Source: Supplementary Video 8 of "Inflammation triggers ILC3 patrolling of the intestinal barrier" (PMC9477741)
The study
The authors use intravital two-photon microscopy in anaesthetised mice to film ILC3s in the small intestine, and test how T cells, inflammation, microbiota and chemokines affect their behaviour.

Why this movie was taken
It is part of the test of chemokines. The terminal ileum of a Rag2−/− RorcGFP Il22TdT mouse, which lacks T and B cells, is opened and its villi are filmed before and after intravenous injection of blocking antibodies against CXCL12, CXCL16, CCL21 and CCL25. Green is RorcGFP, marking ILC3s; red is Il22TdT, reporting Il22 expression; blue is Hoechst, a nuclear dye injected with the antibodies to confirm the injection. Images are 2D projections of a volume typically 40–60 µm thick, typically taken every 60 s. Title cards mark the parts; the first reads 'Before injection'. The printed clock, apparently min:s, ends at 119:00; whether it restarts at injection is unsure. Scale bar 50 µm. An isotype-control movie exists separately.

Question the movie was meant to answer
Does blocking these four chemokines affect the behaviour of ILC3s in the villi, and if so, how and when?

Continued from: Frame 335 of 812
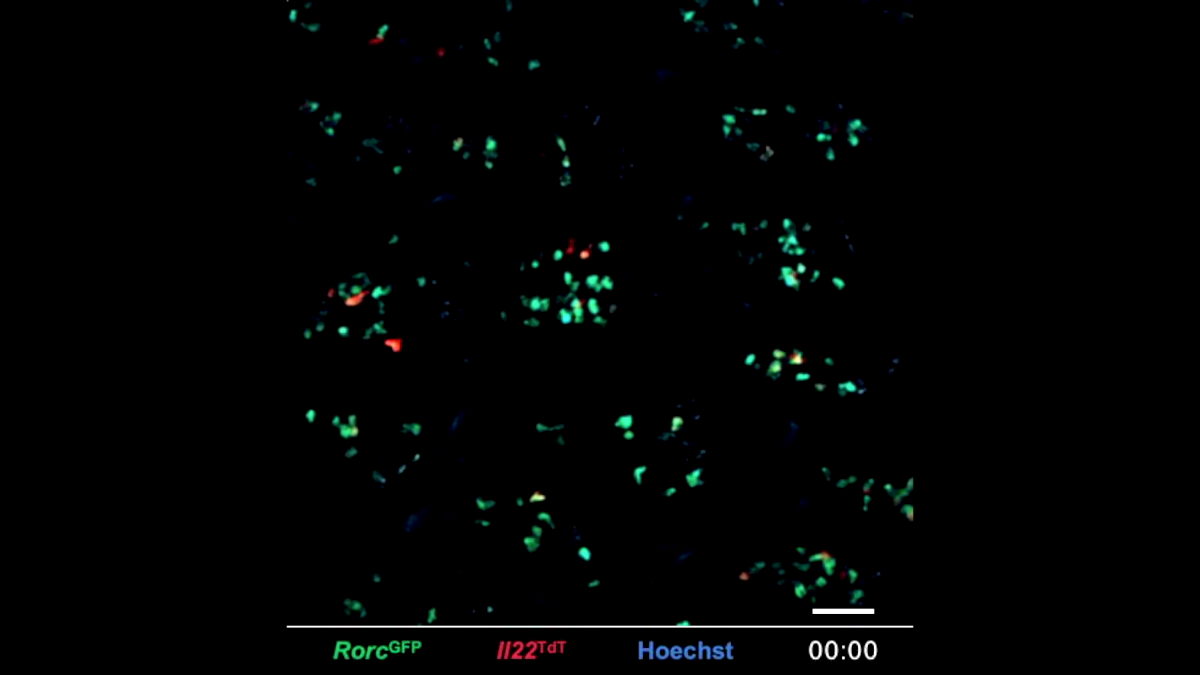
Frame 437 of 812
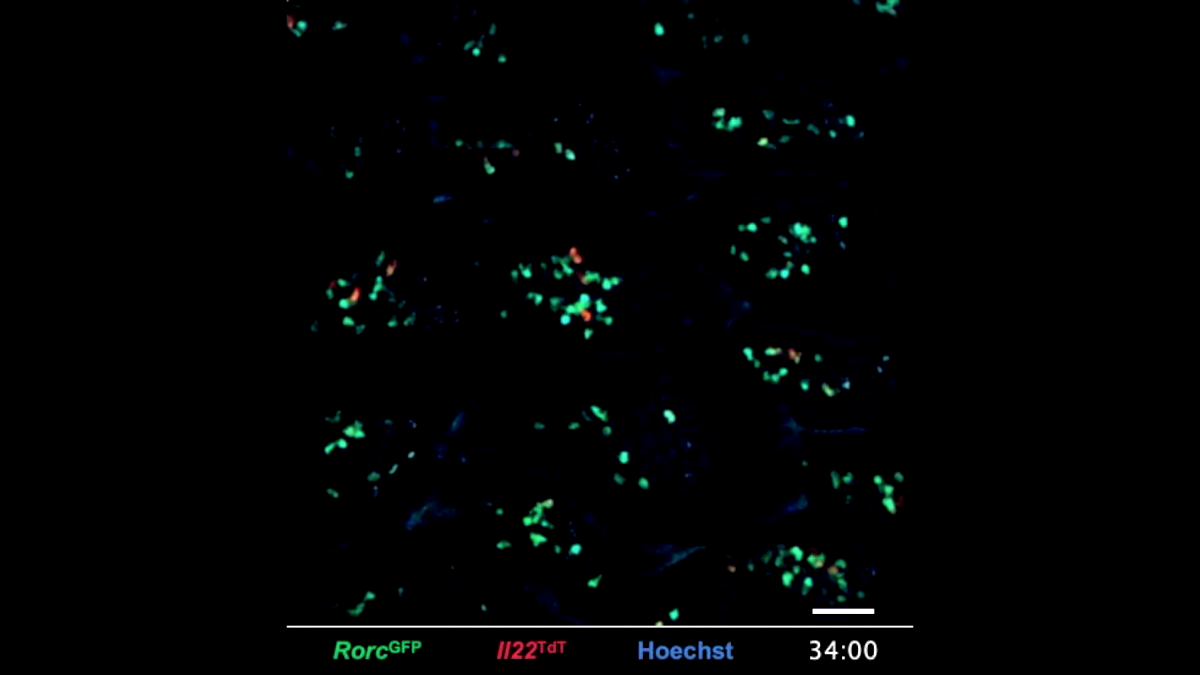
The ILC3s stay motile during the first half hour after injection, but as a population they are already slowing. A typical tracked RorcGFP+ cell shifts about 5 µm in 5 minutes over the first quarter hour and about 3.5 µm over the second, against about 6 µm at baseline. The share staying within 5 µm rises from a third at baseline to 40% and then half. RorcGFP+ cells still reshuffle in the left-hand cluster, and at 16:00 one cell, or several end to end, stretches over 30 µm. An Il22TdT+ cell at the central cluster's far edge holds nearly the same place throughout.

Other Il22TdT+ cells keep patrolling. A wedge-shaped one beside the left-hand cluster crawls more than 60 µm along its edge in 12 minutes. A very bright one enters from the field edge at about 07:00, runs about 40 µm in 4 minutes to the group below that cluster, and moves back and forth against its RorcGFP+ cells. It makes another 40 µm run from 26:00 to 30:00, then leaves over the field edge.

Hoechst rises gradually in fixed patches between groups, which supports delivery, although few distinct nuclei appear. The timing fits weakening chemokine input, but declining tissue condition could do the same; territories persist.

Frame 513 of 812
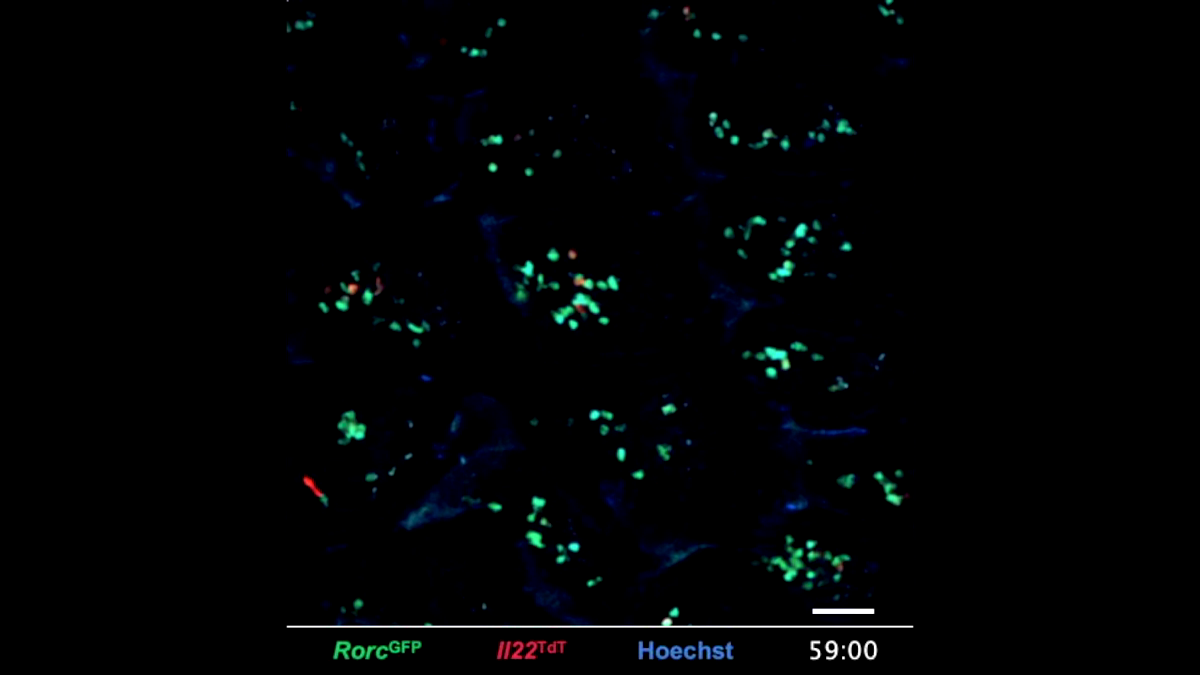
Slowing is now clear across the ILC3 population, although crawling has not stopped. By the last quarter of this hour about two thirds of tracked RorcGFP+ cells stay within 5 µm over 5 minutes, against a third at baseline, and the typical shift has fallen to about 2.5 µm. The Il22TdT+ cell at the central cluster's far edge has kept its place for most of the hour, as has an isolated RorcGFP+ cell at that cluster's lower flank.

Some cells still travel. Below the central cluster, RorcGFP+ cells string out end to end at 46:00, bunch up by about 50:00 and separate again, and by 59:00 one has moved about 25 µm toward the isolated cell. A strongly Il22TdT+ cell comes in over the field edge at 49:00 to 50:00, probably the one that left earlier. It ventures about 27 µm inward, returns and ventures out again, crawling nearly 70 µm in 9 minutes while ending close to where it began, and it stretches as it goes.

Hoechst spreads into curved bands bordering several groups, further evidence of delivery though nuclei remain unresolved. Lost chemokine input could produce this gradual confinement, but so could declining perfusion or long imaging.

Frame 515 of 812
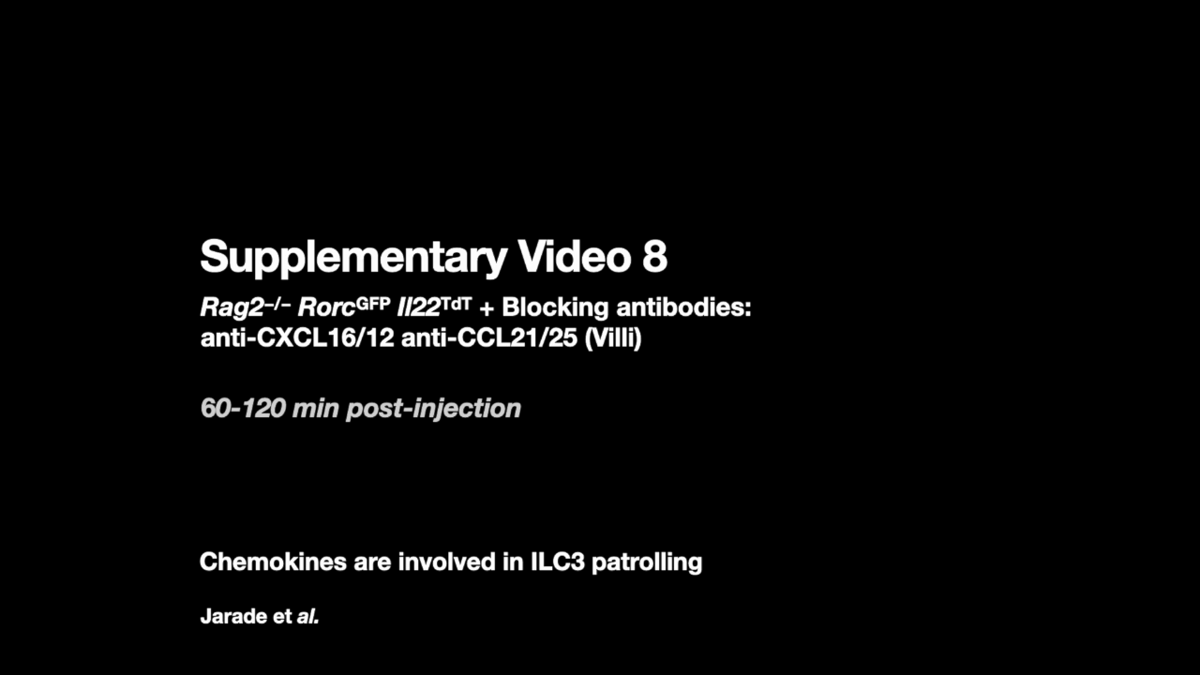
No cells are shown here, but the "60–120 min post-injection" card places the ILC3s' mixed behaviour up to 59:00 within the first hour of blockade. It also fits the printed end time of 119:00, so the clock probably runs from injection and the next segment should continue it.

The second hour is the stronger test. Circulating IgG will have had longer to leave the villus capillaries and neutralise chemokine in the lamina propria, including some held on matrix, and receptor signalling already under way should have faded. If these chemokines sustain patrolling, more ILC3s should stay in place, with shorter runs and perhaps rounder shapes. If crawling persists, other cues, intrinsic motility or incomplete neutralisation become more likely.

A later slowdown would not by itself prove chemokine dependence, because prolonged anaesthesia, laser exposure or declining perfusion could also slow cells. The separate isotype-control movie is needed to exclude these.

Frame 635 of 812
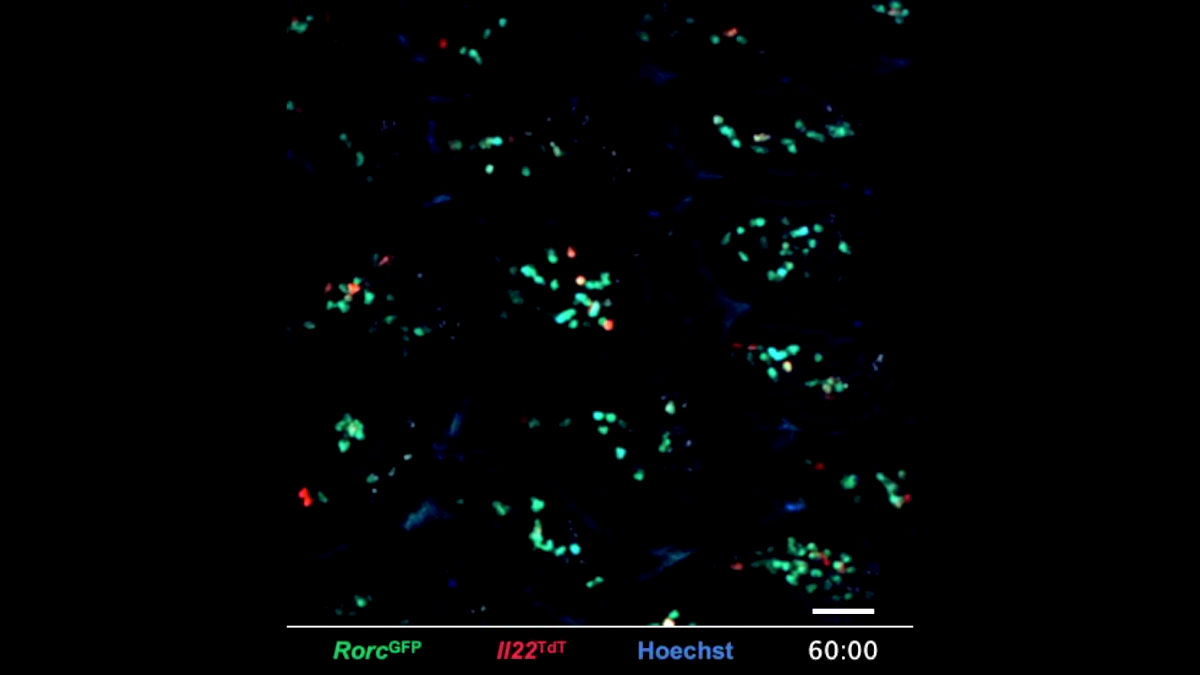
At the start of the second hour of blockade, the ILC3s still occupy separate territories in the lamina propria, so an hour of exposure to the antibodies has neither dispersed nor emptied them. The clock reads 60:00, following on from 59:00, so it does run through the post-injection period.

Many RorcGFP+ cells look compact, and those in the lower left group are packed into a knot about 25–30 µm across. Reduced crawling could produce this, but so could transient crowding, which also occurred at baseline. The strongly Il22TdT+ cell beyond that group, probably the one seen at 59:00, is two-lobed and about 15 µm long; it could be one deformed cell or two touching. Il22 expression remains confined to a minority.

Hoechst shows isolated patches and specks, less continuous than the bands I described earlier, perhaps because depth or contrast differs, so delivery remains supported but not measured. Motility cannot be judged from this one time point, which is the reference for the second hour.

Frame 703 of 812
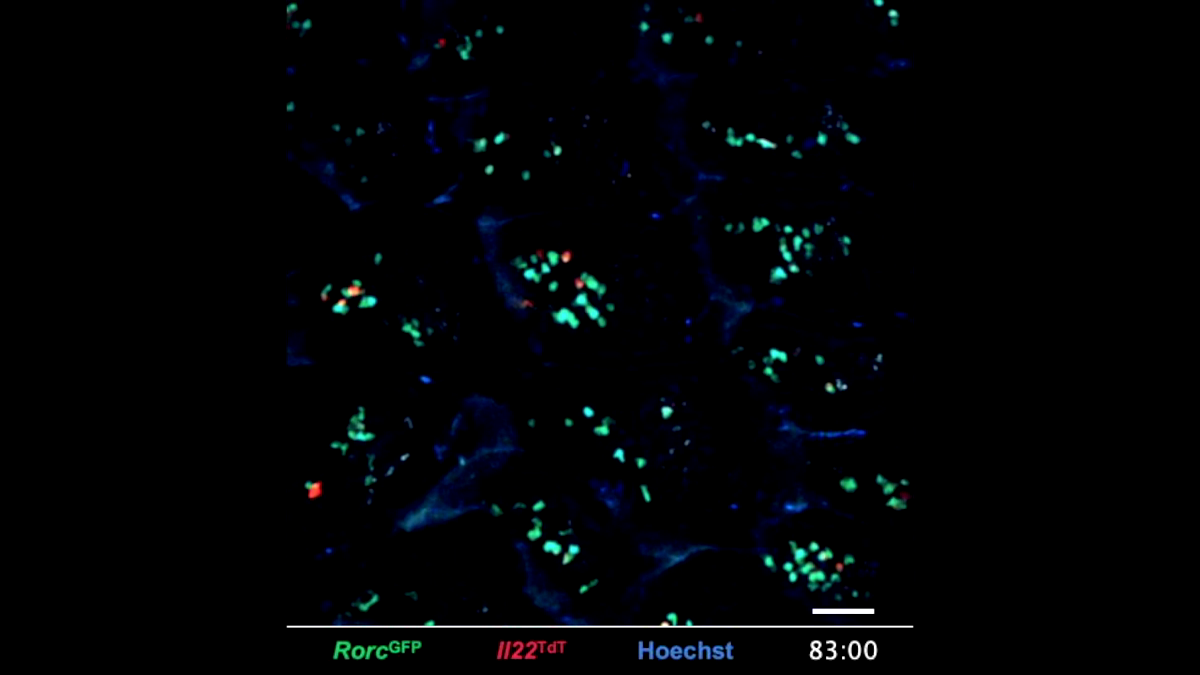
Most ILC3s are now confined, with a few still patrolling among them. About 70% of tracked RorcGFP+ cells stay within 5 µm over 5 minutes and only about 5% move more than 10 µm, against roughly a third and a quarter at baseline. With the cells followed minute by minute, unseen excursions do not explain this. An Il22TdT+ cell at the central cluster's upper margin and several around the left-hand cluster barely move.

The bright Il22TdT+ cell beside the lower left group is an exception. It travels about 45 µm by 66:00, shuttles back in stages and ends only about 10 µm from its start, so its crawling machinery clearly works. In the central cluster, an Il22TdT+ cell at the lower edge stretches near 75:00 and probably crosses at least 40 µm by about 80:00, near 10 µm/min. The lower left knot loosens and sends out extensions, so its packing was transient.

Hoechst spreads into broader bands between groups, strengthening the case for delivery, though depth drift could contribute and nuclei remain unresolved. Reduced chemokine input would fit confinement of most cells, while other cues or incomplete neutralisation could sustain the few that travel; fatigue from anaesthesia or imaging remains possible.

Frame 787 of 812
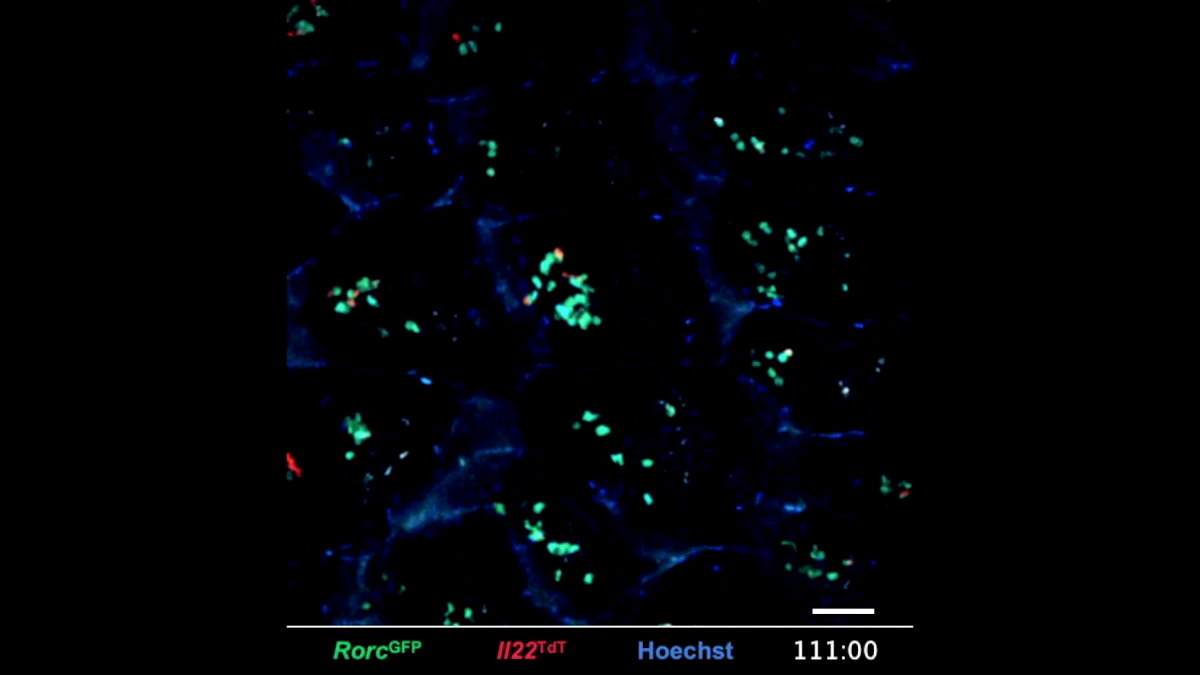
Late in the second hour of blockade, the confinement of ILC3s holds without obviously deepening: about 70% of tracked RorcGFP+ cells still stay within 5 µm over 5 minutes, much as they did an hour and a quarter after injection. A string of four RorcGFP+ cells below the central cluster keeps the same places to within a few micrometres throughout, minute by minute. In the central cluster, RorcGFP+ cells gather into a dense bunch, so small rearrangements continue. Such a plateau suggests a restrained but living state, not progressive arrest.

The bright Il22TdT+ cell beside the lower left group remains the exception. It moves about 20 µm by 92:00, lingers and stretches, then reverses about 35 µm from 101:00 to 106:00, near 7 µm/min, and reaches the field edge.

RorcGFP+ cells fade in the right-hand groups from about 100:00, and the lower right group loses most of its signal by 111:00, while the central cluster keeps its brightness. This one-sided loss points to a shift in depth more than departure or death. Broader Hoechst bands could reflect the same shift as well as dye accumulation. Reduced chemokine signalling could cause the confinement; so could prolonged imaging or anaesthesia.

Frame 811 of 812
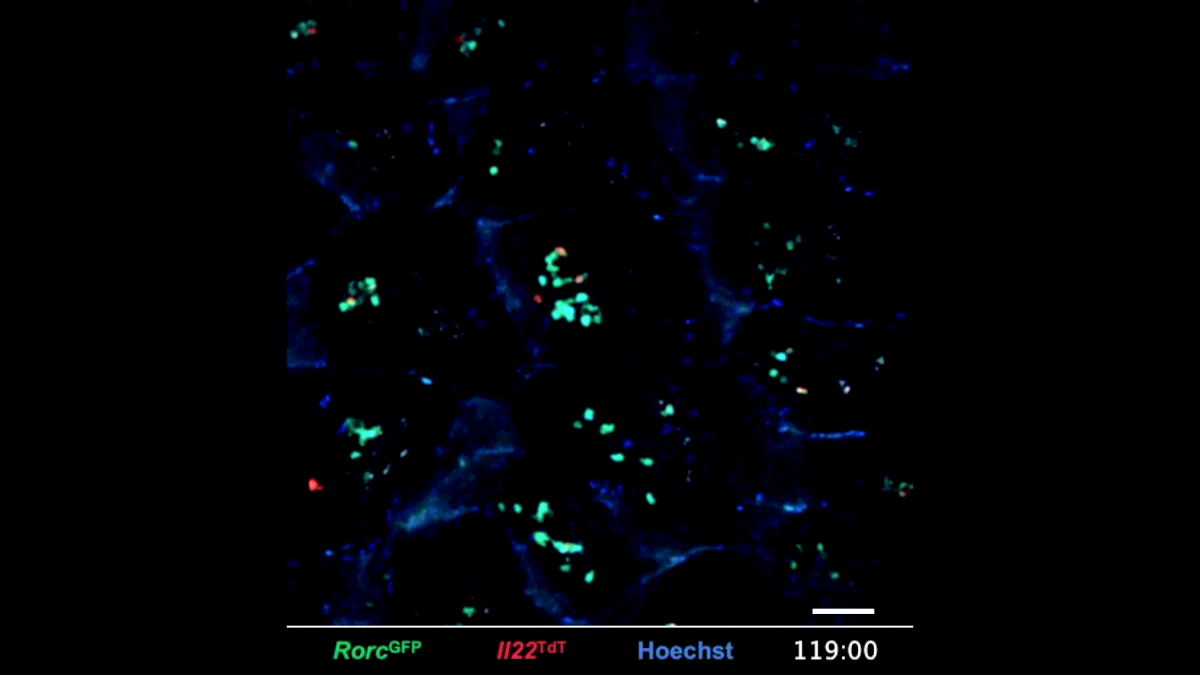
Two hours after injection most of the ILC3s we can follow barely travel, although their cytoskeleton is still active, so they look confined rather than arrested. The string of RorcGFP+ cells below the central cluster moves only a few micrometres in 8 minutes, and the Il22TdT+ cell at the central cluster's far edge still holds its place. The knot in the lower left group extends and withdraws protrusions without leaving its place. The most mobile Il22TdT+ cell crawls inward from the field edge, covering about 25 µm by 115:00, then becomes compact and stays within about 10 µm. Baseline clusters reshuffled far more over similar times.

RorcGFP+ cells in several right-hand groups, already dim, fade further, sharply in the last minute, probably from a focal shift rather than departure; central and left-hand cells show that confinement is not an artefact of this.

The pattern fits partial dependence on these chemokines for sustained displacement, built up over the first hour and then held, with protrusion continuing without them. Fatigue from anaesthesia, imaging or falling perfusion could add to it, and blocking all four together cannot say which chemokine matters.

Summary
ILC3s in the villus lamina propria crawl by actin remodelling, probably surveying the tissue for cues that elicit IL-22. Baseline is one 15-minute recording, shown twice. Cells alternated pauses with runs of about 5–14 µm/min, reversed, and reshuffled within lasting territories, while a minority expressed Il22TdT strongly. Over 5 minutes a typical tracked cell shifted about 6 µm, and about a third stayed within 5 µm.

After injection, slowing began within the first half hour and built up through the first hour: the share staying within 5 µm rose to 40%, 50%, 57% and 66% in successive quarter hours. It then held at about 65–73% to 119:00, with typical shifts of 2.5–3 µm. A few cells still travelled, notably one very bright Il22TdT+ cell with runs of 35–45 µm, and confined cells kept extending protrusions. Territories persisted. Hoechst rose gradually around the groups, supporting delivery but not showing how much chemokine was neutralised. Right-hand groups dimmed from about 100:00, probably from a focal shift.

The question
Partly answered. ILC3s travel less after the four chemokines are blocked, gradually and incompletely, with most of the change inside the first hour. Frames 121–167 (repeated in 169–213) show vigorous baseline patrolling, 335–513 progressive slowing, and 635–811 confinement alongside a few mobile cells. This fits CXCL12, CXCL16, CCL21 and CCL25 sustaining displacement, with other cues, intrinsic motility or incomplete neutralisation supporting what remains.

In the matched isotype movie, measured the same way, the confined share stayed at 20–29% for the first 75 minutes, then rose to about 47–50% by two hours. Early slowing is therefore not inevitable with injection and imaging, but part of the late immobility probably is. One mouse per condition cannot settle it; a second isotype movie slowed sooner, to about 43% in its first hour. Hoechst also labelled nuclei promptly in the isotype movies but only weakly here, so poorer perfusion, depth or display may differ.

Shape is weak evidence: the share of elongated cells changed little while displacement halved. The pooled antibodies cannot identify which chemokine matters. From other work, CXCR6–CXCL16 positions NKp46+ ILC3s in villi and CCR9–CCL25 guides homing to the small intestine [PMC6713999]; in a separate movie with anti-CCL25 alone, cells also became confined after about 40 minutes, which makes CCL25 a candidate.

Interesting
1. One very bright Il22TdT+ cell patrolled throughout, yet Il22TdT+ cells in the central and left-hand clusters were as confined as their neighbours. Il22 expression alone therefore does not predict escape. The mobile cell shows little RorcGFP, so it may be a different Il22-expressing cell, or use other cues. Confidence is low: it is one cell. Test by tracking many cells by Il22TdT and RorcGFP level, with and without blockade.

2. The lower left knot kept extending and withdrawing protrusions without moving away late in blockade. Chemokines might sustain polarity, adhesion or speed rather than power protrusion. In inflamed lung, blocking Gαi with pertussis toxin lowered T cell speed but left their intermittent pattern [PMC5647329], so a partial effect is plausible. Confidence is moderate for the behaviour and low for the mechanism. Test with an actin reporter in ILC3s, measuring protrusion lifetime and displacement, and with Gαi inhibition.

3. At baseline, cells ran straight, reversed and exchanged neighbours, yet their groups held their places, and these layouts persisted after blockade. Villus architecture probably sets them: in the isotype movie, Hoechst outlines each villus around one ILC3 group. Confidence is high for the persistence and moderate for the cause. Test by labelling stroma, vessels and epithelium, then mapping tracks and turning points onto them.

